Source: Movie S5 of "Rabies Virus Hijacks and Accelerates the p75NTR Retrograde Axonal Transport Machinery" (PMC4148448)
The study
The authors add fluorescent rabies virus to cultured dorsal root ganglion (DRG) explants from E12.5–13.5 mouse embryos, and use live imaging to study how the virus behaves at axon tips and along axons, and what part p75NTR plays.

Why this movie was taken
It is a two-colour look at virus and receptor at the growth cone of a DRG axon. Virus particles (EGFP fused to the viral phosphoprotein P) are shown in red. p75NTR, labelled on living cells with a fluorescent antibody to its extracellular part (10 min, then washed), is shown in green; overlap looks yellow or orange. Imaging is TIRF with a 100× lens, so only fluorescence close to the glass is seen. Single panel. The caption gives 1 frame per second (the methods say 1.12 s per frame for this type of experiment); the printed clock runs from 1 to 97 s. Scale bar 5 µm. White arrows were added by the authors to point out particles.

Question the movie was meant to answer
How do virus particles and p75NTR behave relative to each other at the axon tip over time?

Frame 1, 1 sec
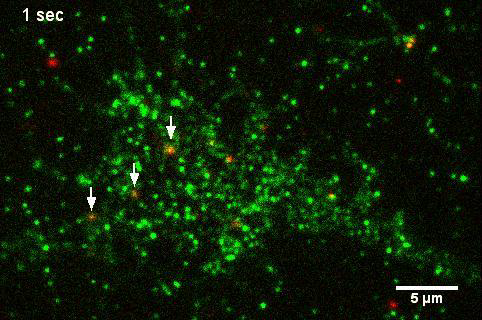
The growth cone is the sensing tip of a sensory axon, where membrane receptors meet ligands before some are internalised and carried to the distant cell body. p75NTR normally binds neurotrophins here; in other work, it enters endosomes that dynein hauls along axonal microtubules, and the rabies glycoprotein also binds this receptor. A virus landing on an axon tip could therefore use a route built for growth-factor signals. The movie asks whether virus and p75NTR merely meet or stay and move together.

At 1 s the growth cone is spread on the glass, its footprint marked by dense p75NTR puncta that narrow on one side into what is probably the axon shaft. The puncta suggest receptor grouped in membrane clusters or early endosomes, though the bivalent antibody may add clustering. Sparse puncta beyond the cell are probably antibody or membrane remnants stuck to the glass.

The three arrowed virus particles, and a few others within the footprint, carry overlapping p75NTR signal, whereas some particles outside it show virus alone. That fits receptor association on the cell, but in such a crowded field some overlap could be chance, and one frame cannot separate surface-bound from internalised virus. Shared movement would be stronger evidence.

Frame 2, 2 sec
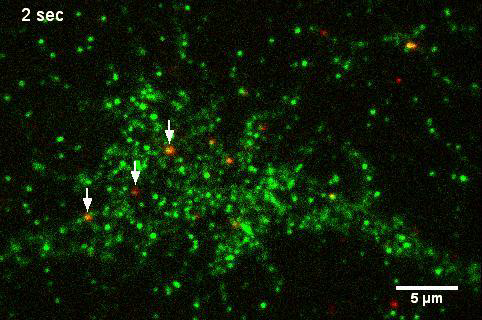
Within a second, p75NTR in the growth cone is already rearranging: many puncta inside the footprint have shifted, dimmed or appeared, while most of those beyond the cell hold their places. That contrast supports the earlier idea that the outlying puncta are stuck to the glass, and shows the cell's own receptor is mobile, by drifting in the membrane, riding in vesicles or moving in and out of the thin TIRF layer. Two elongated p75NTR streaks could be tubular carriers or puncta that moved during the exposure.

The virus is less mobile. The uppermost arrowed particle stays put and keeps its p75NTR signal; the leftmost shifts about 0.3 µm, still with receptor signal. The middle one moves about 0.2 µm and now shows mostly virus, so its overlap may have been chance, or its receptor signal may simply be fluctuating. Steps this small fit local jostling or diffusion, and one interval cannot show directed transport.

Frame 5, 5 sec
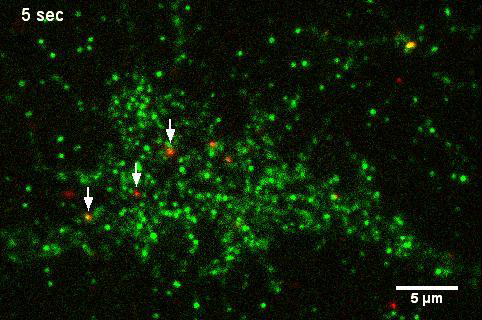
The growth cone is holding most of its virus nearly in place while p75NTR keeps moving around it. Over three seconds the arrowed particles shift by no more than about 0.2 µm, whereas receptor puncta rearrange from one second to the next. The virus is probably tethered at the membrane or sitting in a vesicle not yet coupled to a motor; these frames cannot say which. One unarrowed particle nearer the axon, strongly overlapped by p75NTR, steps about 0.4 µm toward the shaft between 3 and 5 s, a shared shift too brief to call transport.

Receptor signal on individual particles varies. The leftmost keeps strong overlap, the middle one stays mostly virus, and the uppermost brightens in p75NTR before ending virus-dominated with receptor beside it. Receptors may be exchanging around a held virus, although noise, depth changes or slightly offset colour exposures could do the same, so a single low-overlap frame does not mean release.

A blurred virus signal without clear p75NTR appears near the cell margin at 5 s, perhaps a free particle drifting into the TIRF layer.

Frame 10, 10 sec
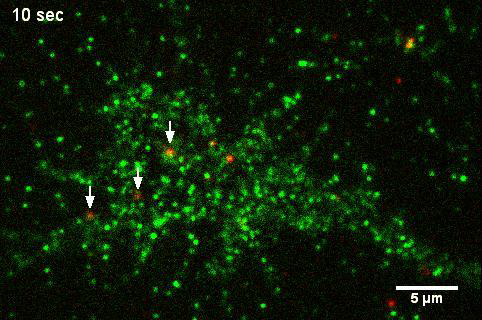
The growth cone still holds its virus nearly in place, but particles now repeatedly lose and regain p75NTR, which favours fluctuating receptor signal around held virus over lasting separation. The uppermost particle barely moves while its receptor signal strengthens, peaking around 9 s. The middle one, mostly virus at 5 s, shows clear overlap at 7 s before dimming, so my suggestion that its early overlap was chance looks less secure. The leftmost becomes more virus-dominated. The arrowed particles shift by only about 0.1–0.3 µm, with no sustained run that would indicate motor transport.

Deeper in the growth cone, another virus signal strengthens from 6 to 9 s beside p75NTR, then fades at nearly the same spot. It probably moved vertically through the TIRF layer, so fading need not mean release or departure.

The blurred virus at the margin is gone by 6 s, consistent with a free particle passing through rather than binding.

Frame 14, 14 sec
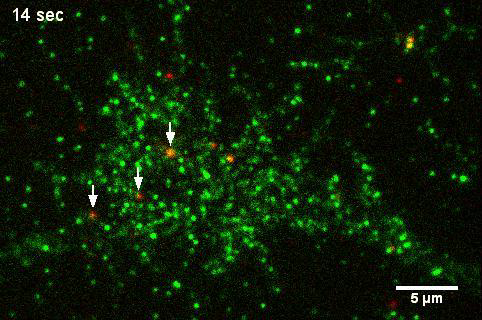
The growth cone keeps its virus anchored while receptor signal on individual particles rises and falls independently. Two unarrowed particles about 1.8 µm apart show this best: the one nearer the axon shaft is mostly virus through 12 s, then gains strong p75NTR overlap at 13–14 s, while its neighbour loses most of its overlap over the same seconds. Opposite changes so close together argue against focus drift or a uniform colour offset. Mobile receptor clusters may simply be passing held virus: about one random spot in seven within this crowded footprint carries comparable receptor in any second, so such brief meetings need no binding.

The uppermost arrowed particle keeps its p75NTR in every frame without travelling, far more often than chance would give and the most persistent pairing so far. The middle and leftmost stay largely virus-dominated; the leftmost shifts about 0.2 µm, still too little to indicate motor transport.

A virus without clear p75NTR strengthens at the growth cone's edge by 14 s, perhaps a particle settling near the membrane. Fainter ones nearby last about one frame, as expected for free virus passing through.

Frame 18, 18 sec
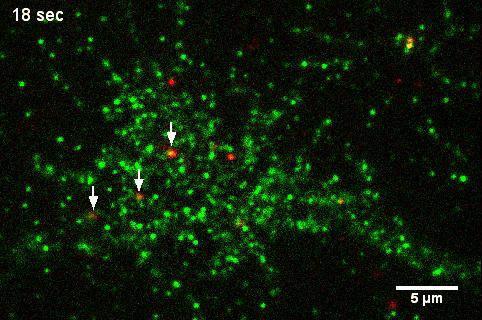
The growth cone keeps its virus in place while receptor signal changes on individual particles within a second. The unarrowed particle nearer the axon shaft shows this best: p75NTR overlap is strong through 15 s, weaker at 16 s, back at 17 s and nearly absent at 18 s, with almost no movement. Swings this fast could reflect receptors passing by, or flicker in a dim signal. The uppermost arrowed particle stays paired, the middle one recovers some overlap, and the leftmost dims.

The virus at the growth cone's edge now looks bound: it persists, brightens and shifts about 0.5 µm inward, roughly 0.1 µm per second, while the arrowed particles barely move. That is close to the rearward flow measured in sensory growth-cone lamellipodia in other work, about 0.08 µm per second (PMC4713067), so actin or membrane flow is a fair guess, though diffusion could contribute. It shows no clear p75NTR, so probably either receptor there is undetected or something else holds it.

Toward the axon, a faint particle creeps about 0.4 µm toward the shaft and shows clear overlap by 18 s. That is slow drift, not motor transport.

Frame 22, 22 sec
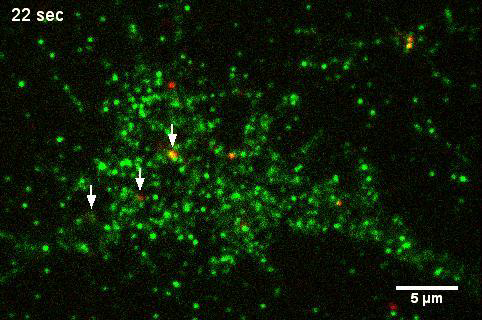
The growth cone is keeping its longest-held virus paired with p75NTR: the uppermost arrowed particle gains receptor signal through 22 s while shifting only about 0.1 µm. That persistence fits a stable virus-receptor complex or recruited receptor better than passing clusters, but without travel it cannot show shared transport.

The leftmost particle fades almost completely without moving off, as expected if it lifts away from the glass, perhaps by internalisation, though bleaching or release would look similar. The middle particle gains p75NTR at 19 s, then becomes virus-dominated and dims, while the unarrowed one nearer the shaft regains partial overlap. A stationary virus-p75NTR pair outside the growth cone also flickers in balance, so some of these swings are probably measurement noise.

The virus at the growth cone's edge edges inward another 0.25 µm or so, unevenly and still without clear p75NTR, fitting slow membrane or actin flow or diffusion. The particle toward the axon keeps fluctuating overlap but makes no run toward the cell body.

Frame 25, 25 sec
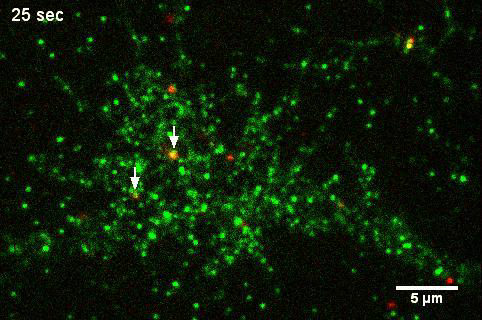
The growth cone keeps virus confined, but individual particles are not equally tightly held. The uppermost arrowed particle stays within about 0.1 µm and keeps strong p75NTR signal, still the most stable pairing. The middle one shifts about 0.5 µm away from the axon, mostly between 23 and 24 s, then shows clearer receptor overlap at 25 s. One short step in that direction fits a loose membrane tether or local diffusion better than retrograde transport.

The leftmost particle is no longer marked, yet a faint virus signal appears about 0.8 µm farther from the axon at 24–25 s. If it is the same particle, my statement that it faded without moving off was too firm.

The virus at the growth cone's edge creeps another 0.3 µm inward and gains a hint of p75NTR, perhaps as it enters receptor-rich membrane. The particle near the shaft loses most of its overlap without travelling. A bright virus without receptor overlap appears beside the axon at 25 s, probably newly arrived from solution, but one frame cannot show binding.

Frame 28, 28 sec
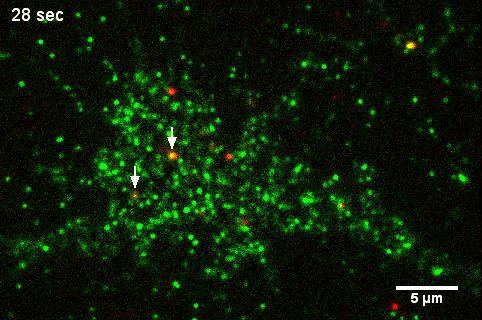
The growth cone is still holding virus without carrying it toward the cell body. The uppermost arrowed particle shifts only about 0.1 µm and shows strong p75NTR overlap in every frame while receptor puncta around it rearrange, which fits local complexes or a stationary compartment better than chance crossings. The middle particle stays where its last step left it; its overlap drops at 26–27 s and returns by 28 s, so the virus can remain held when detectable receptor falls.

The particle toward the axon brightens and regains overlap almost in place, as expected if it moved closer to the glass, not along a microtubule. The virus at the growth cone's edge creeps about 0.2 µm inward but remains virus-dominated, so the hint of p75NTR at 25 s did not develop into a pairing.

The bright particle beside the axon is gone by 26 s, probably free virus passing through. The faint signal I suggested might be the displaced leftmost particle has also vanished, leaving that particle's fate unresolved.

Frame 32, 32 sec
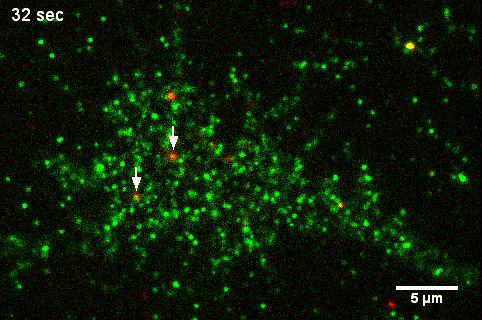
The growth cone's most stable virus-receptor pairing weakens. The uppermost arrowed particle keeps p75NTR through 31 s apart from a dip at 30 s, then turns virus-dominated and dimmer at 32 s, within about 0.15 µm of where it was. A virus-p75NTR pair outside the growth cone, on a fine receptor-bearing process, stays bright, so general bleaching or focus loss is unlikely. Receptor leaving or a small lift from the glass could explain it, but one frame cannot show release. The lower arrowed particle does the reverse, virus-dominated at 29–31 s and paired again at 32 s, shifting only about 0.15 µm, so a held particle can evidently regain detectable receptor.

The virus at the growth cone's edge hardly moves until 30 s, then jumps about 0.3–0.4 µm inward at 31 s and stops. In the same second it picks up its first partial p75NTR signal and keeps it at 32 s, perhaps by reaching a receptor cluster. The slowing and sudden step suit tethered diffusion or an intermittent pull better than steady flow. The particle toward the axon stays put with partial overlap, and no particle starts a sustained run toward the cell body.

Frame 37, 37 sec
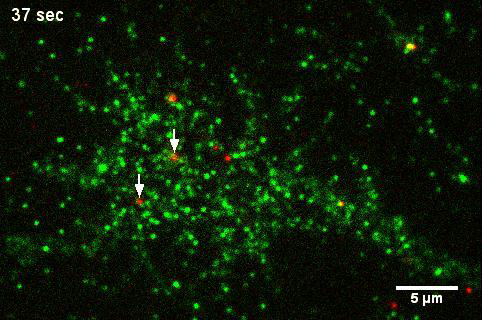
The growth cone keeps virus and p75NTR meeting at nearly fixed sites. The uppermost arrowed particle stays virus-dominated and dims by 35 s, then regains overlap at 36 s, weaker at 37 s, within about 0.15 µm of where it was, so the weakening at 32 s was not lasting loss of receptor.

The lower arrowed particle creeps about 0.5 µm, mostly after 34 s, and its p75NTR signal strengthens to a peak at 36 s before becoming weak at 37 s. Virus and receptor may therefore share part of this shift, but it is short and only partly toward the axon, fitting a loosely tethered complex or local membrane movement better than dynein transport.

The virus at the growth cone's edge creeps about 0.2 µm inward and holds the partial p75NTR overlap it gained at 31 s in nearly every frame, more lasting than a chance crossing and perhaps early pairing. The two unarrowed neighbours fade, then brighten almost in place with little p75NTR, probably through small depth changes. The particle toward the axon becomes more strongly paired without travelling.

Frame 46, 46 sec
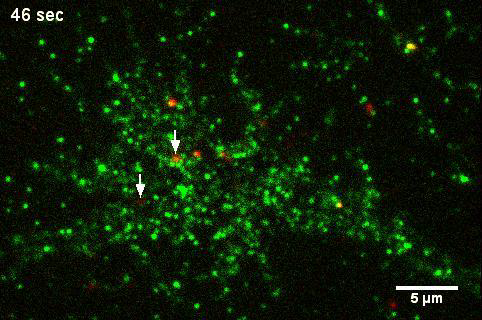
The growth cone's edge virus becomes strongly paired with p75NTR while the lower arrowed particle fades. The edge virus's receptor signal more than doubles at 38 s, as it creeps about 0.35 µm inward by 39 s, and stays strong through 44 s before a weaker mix at 45–46 s; from 39 s it almost stops. This strengthens the idea of local association, perhaps as the virus enters receptor-rich membrane, though lasting binding is unproven.

The lower arrowed particle pairs briefly at 40 s, then fades almost in place while other virus stays bright. It probably lifted from the glass, perhaps into the cell, but release or bleaching remains possible. The uppermost keeps fluctuating overlap within about 0.15 µm.

A new virus appears at full brightness at 42 s between it and the two unarrowed neighbours, and holds its place through 46 s with little p75NTR, suggesting capture from solution or descent into the TIRF layer. The neighbour nearer the axon shows strong p75NTR for one second at 41 s, then fades; the other shifts about 0.7 µm. No particle makes a sustained run toward the cell body.

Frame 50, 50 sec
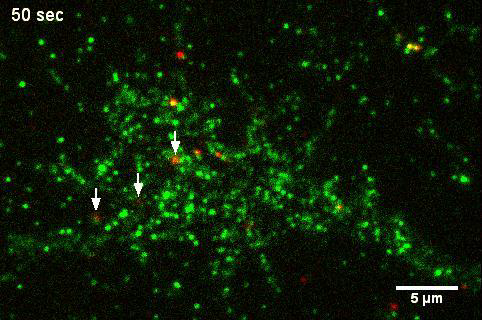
The growth cone is strengthening the virus-receptor pairing at its edge. The edge virus, in a weaker mix at 46 s, regains p75NTR by 47 s and keeps strong overlap through 50 s while moving only about 0.1 µm. Renewed overlap at an almost fixed spot supports local association, though not yet internalisation. The uppermost arrowed particle stays equally still, its receptor signal fluctuating.

The lower arrowed particle is dim but not lost: it flickers almost in place and pairs briefly at 47–48 s. Complete release at 46 s is therefore less likely than a site held near the limit of detection. A newly arrowed faint signal near the far margin, with partial p75NTR at 49–50 s, could be the earlier leftmost particle returning, but its identity is uncertain.

Outside the growth cone, the virus-p75NTR pair on a fine receptor-bearing process begins to part: one virus pulls away along the process until the two are about 0.6 µm apart at 50 s, both still carrying receptor. The particle toward the axon loses much of its overlap without travelling. Bright virus without p75NTR appears around the growth cone at 49–50 s, probably free particles.

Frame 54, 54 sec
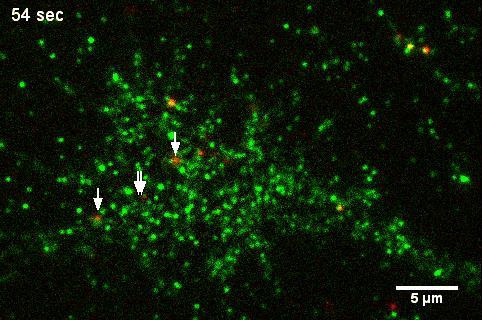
The growth cone still holds its edge virus near the glass with the strongest receptor association. This virus shows clear p75NTR overlap in every frame and shifts only about 0.1 µm, strengthening the case for a local complex or stationary compartment. The uppermost arrowed particle hardly moves either, but its receptor signal is weaker and dips at 53 s. The two particles beside it on the axon side hold less well: one nearly vanishes within a second at 52 s and the other dims, by lifting from the glass or letting go, and neither had lasting overlap.

The leftmost particle stays almost in place and brightens with p75NTR by 54 s, more like settling toward the glass than passing through. The middle one remains near the detection limit; a faint virus signal about 0.4 µm away at 54 s may be a displacement or a second particle.

Outside the growth cone, the departing virus moves another 0.7 µm by 52 s, mostly in one second, and stops about 1.3 µm from its partner, still with p75NTR signal. It follows a fine receptor-bearing process, so it may be sliding on or within another neurite; the step is brief, not sustained transport.

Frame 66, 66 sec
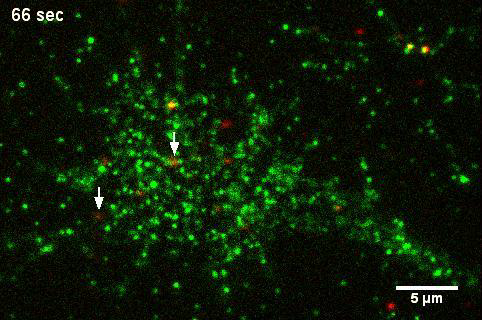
The growth cone is letting its longest-held virus-receptor pair fade while the pair at its edge persists. The uppermost arrowed particle shows strong p75NTR at 56 to 59 s, turns virus-dominated by 62 s and remains dim at 66 s, all nearly in place. The edge virus keeps its brightness meanwhile, so this is not general bleaching. Receptor may be leaving a tethered particle, or the complex may be lifting from the glass, perhaps into the cell.

The edge virus keeps p75NTR overlap while shifting about 0.3 µm outward by 58 to 60 s, then roughly 0.4 µm back by 66 s. Virus and receptor probably move together on a local tether, since the reversal argues against steady retrograde transport.

The middle particle disappears by 62 s, but faint paired signal about 0.4 µm away at 66 s suggests recovery or replacement. New virus signals appear at the far margin from 60 s and, faintly, deeper in the growth cone from 64 s, suggesting capture or descent. At the edge of the axon shaft, virus flickers between 60 and 64 s, first nearer the growth cone and then farther, and is gone by 65 s. These may be separate free particles; they show no steady direction.

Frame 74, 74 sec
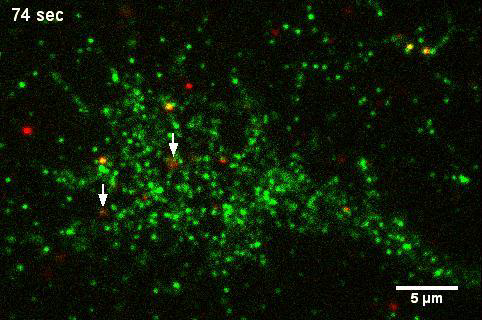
The growth cone still holds most virus locally, but two particles now creep in the axon's direction. The leftmost arrowed particle moves about 0.4 µm inward, and the one toward the axon moves roughly 0.7 µm closer to the shaft, more than half of it after 71 s. Puncta stuck to the glass stay put and the unarrowed neighbour shifts about 0.4 µm the other way, so this is not stage drift. At 0.05–0.1 µm per second, rearward actin or membrane flow is a likelier cause than fast dynein transport, though diffusion remains possible. Both show p75NTR overlap intermittently, so shared movement is only suggestive.

The virus that appeared at the far margin has stayed, brightened and gained strong, fluctuating p75NTR overlap almost in place, supporting capture and local association. The edge virus also stays, virus-dominated from 70 s until overlap recovers at 74 s. The uppermost arrowed particle remains dim and diffuse with variable receptor signal, so the fading I described has not become a loss.

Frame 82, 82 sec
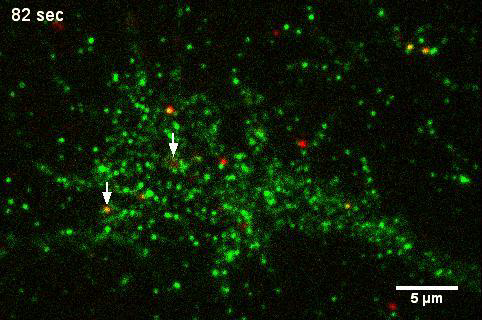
The growth cone is drawing two virus-receptor pairs slowly inward. The leftmost arrowed particle creeps another 0.4 µm and brightens with fluctuating p75NTR overlap from 77 s, making it the better candidate for shared movement. The edge virus also keeps overlap while shifting about 0.3 µm inward. They approach the centre from different sides while the pair outside the cell stays put. Roughly 0.04–0.05 µm per second is compatible with rearward actin or membrane flow and far below the roughly 1 µm per second of rabies virus transport in axons (PMC6070286), though diffusion along a loose tether remains possible.

The unarrowed neighbour nearer the axon shows the opposite: from 79 s it brightens strongly and stays in place with no detectable p75NTR, so virus can be held here without visible receptor. Near the middle particle's old site, virus returns with p75NTR at 77–80 s.

The far-margin virus turns from strong overlap to virus-dominated and fades by 81 s, while receptor puncta remain beside its former site. It may have been released, bleached or lifted from the glass, perhaps by entering the cell. The particle toward the axon shifts only 0.2–0.3 µm, so its earlier creep did not become a run. The uppermost arrowed particle remains dim and stationary.

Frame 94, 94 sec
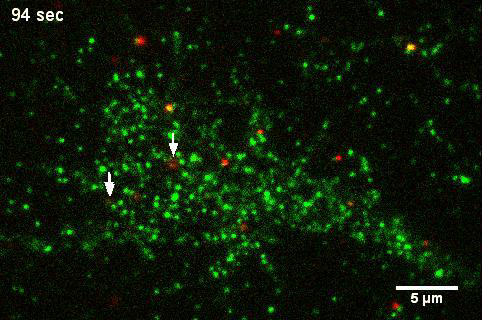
The growth cone's two inward-moving virus-receptor pairs now diverge. The leftmost arrowed particle creeps on at about 0.06 µm per second, more along the margin than toward the axon, still paired at 88 s. It then fades almost to nothing by 94 s, probably by lifting from the glass or entering the cell, though bleaching or release remains possible. The edge virus keeps p75NTR throughout but shifts about 0.4 µm outward by 88 s and partly returns, so a tether fits better than steady inward flow.

On the fine receptor-bearing process outside the growth cone, one virus travels about 1.2 µm back along it and merges with its partner by 90 s, moving at roughly 0.2 µm per second from 82 to 86 s. Its p75NTR signal falls to about half or less on the way, so receptor clearly travelling with it is not shown.

Virus without clear p75NTR is held in several places: the neighbour nearer the axon throughout, a particle beside the axon base from 86 s, perhaps stuck to the glass, and another on the shaft at 90–94 s. One more lands on a filopodium at 92 s and picks up partial p75NTR at 93–94 s. None runs toward the cell body.

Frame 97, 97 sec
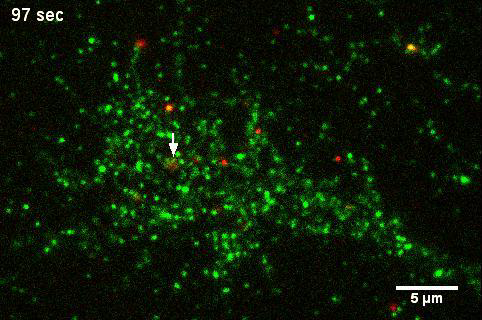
The growth cone ends the movie still holding virus locally, with p75NTR coming and going and no run toward the cell body. The edge virus keeps its receptor signal within about 0.1 µm, though it is more virus-dominated at 96 s, which supports a tethered complex. The uppermost arrowed particle stays dim and diffuse but gains surrounding p75NTR by 97 s, so its site is still occupied.

The leftmost particle loses its arrow, yet faint virus flickers near its site at 95–96 s, so it probably hovers near the detection limit. About 2 µm deeper, near the middle particle's old site, virus brightens at 95 s, then dims as p75NTR shows there at 97 s. The virus on the shaft is gone by 95 s without visible travel, so it was not a transported particle here.

The virus on the filopodium beyond the margin stays attached and creeps about 0.2 µm toward the growth cone, with a receptor-bearing line beneath it at 97 s. Other viruses ride filopodia inward on actin flow (PMC2518865), and this one may be starting to, but five seconds cannot tell. Overall, this movie supports local virus-receptor association; internalisation and long-range co-transport remain unshown.

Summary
The growth cone is the axon tip's sensing surface, where p75NTR normally binds neurotrophins; in other work, bound receptor is internalised and dynein carries it to the cell body. Here the receptor lies in dense, mobile puncta that rearrange within a second, while virus is held at a few sites. The uppermost arrowed particle is paired with p75NTR in almost every second to 31 s, then intermittently, and from about 62 s stays dim with no receptor peak of its own; it creeps inward about 1 µm. A virus arriving at the edge by 14 s moves inward without receptor, gains partial overlap at 31 s and strong overlap at 38 s, then nearly stops and keeps it to 97 s. A particle toward the axon, often paired, creeps about 1.7 µm toward the shaft, mainly before 25 s and at 67–76 s. The leftmost particle creeps with p75NTR around 77–88 s, then fades. Others come and go, probably through capture, release or depth changes. No particle makes a sustained run toward the cell body.

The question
The movie answers partly: some viruses stay with p75NTR and others do not. About one random spot in seven within the growth cone carries comparable receptor in any second, so brief overlap means little. Pairing far exceeds that for the uppermost particle at 1–31 s (about 94% of seconds), the edge virus from 38 s (over 90%) and the particle toward the axon (about 65%, against 10% for spots around it). The neighbour nearer the axon is paired no more often than chance and is held from 79 s without detectable receptor, though unlabelled receptor would be missed. Limited shared movement appears in the edge, leftmost and axon-side particles. Close overlap does not prove binding. TIRF sees only a thin layer at the glass, so virus rising into the axon would simply dim; the study's own movie of internalisation shows a virus flickering and creeping before it disappears. The fading here could be uptake, but internalisation and long-range co-transport are not shown.

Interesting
1. The edge virus slows before it gains receptor: roughly 0.1 µm per second at 14–24 s and 0.04 at 24–30 s without p75NTR, then about 0.01 once strongly paired. The early speed matches rearward flow in sensory growth-cone lamellipodia, about 0.08 µm per second (PMC4713067). The virus may ride that flow on another attachment until it reaches slower, receptor-rich membrane; because slowing starts first, p75NTR is unlikely to be its only brake. Confidence is low, with one particle. Tracking many particles with actin labelled, myosin II inhibited and p75NTR absent would test this.

2. The uppermost particle loses about two thirds of its virus signal after 62 s, together with its receptor peak, while the edge virus keeps its brightness. General bleaching is therefore unlikely, and lifting from the glass, perhaps in an endosome, is a good candidate. A pH-sensitive or surface-quenchable virus label would separate uptake from local lifting.

3. Two viruses outside the growth cone look merged at 32 s, part by about 1.3 µm at 50–52 s and rejoin by 90 s. Averaging the receptor signal shows they lie on a fine p75NTR-bearing process. Receptor signal on the moving one falls during its return, so it may slide past receptor instead of carrying it. The movement is clear; whether it is on or inside the process is not.

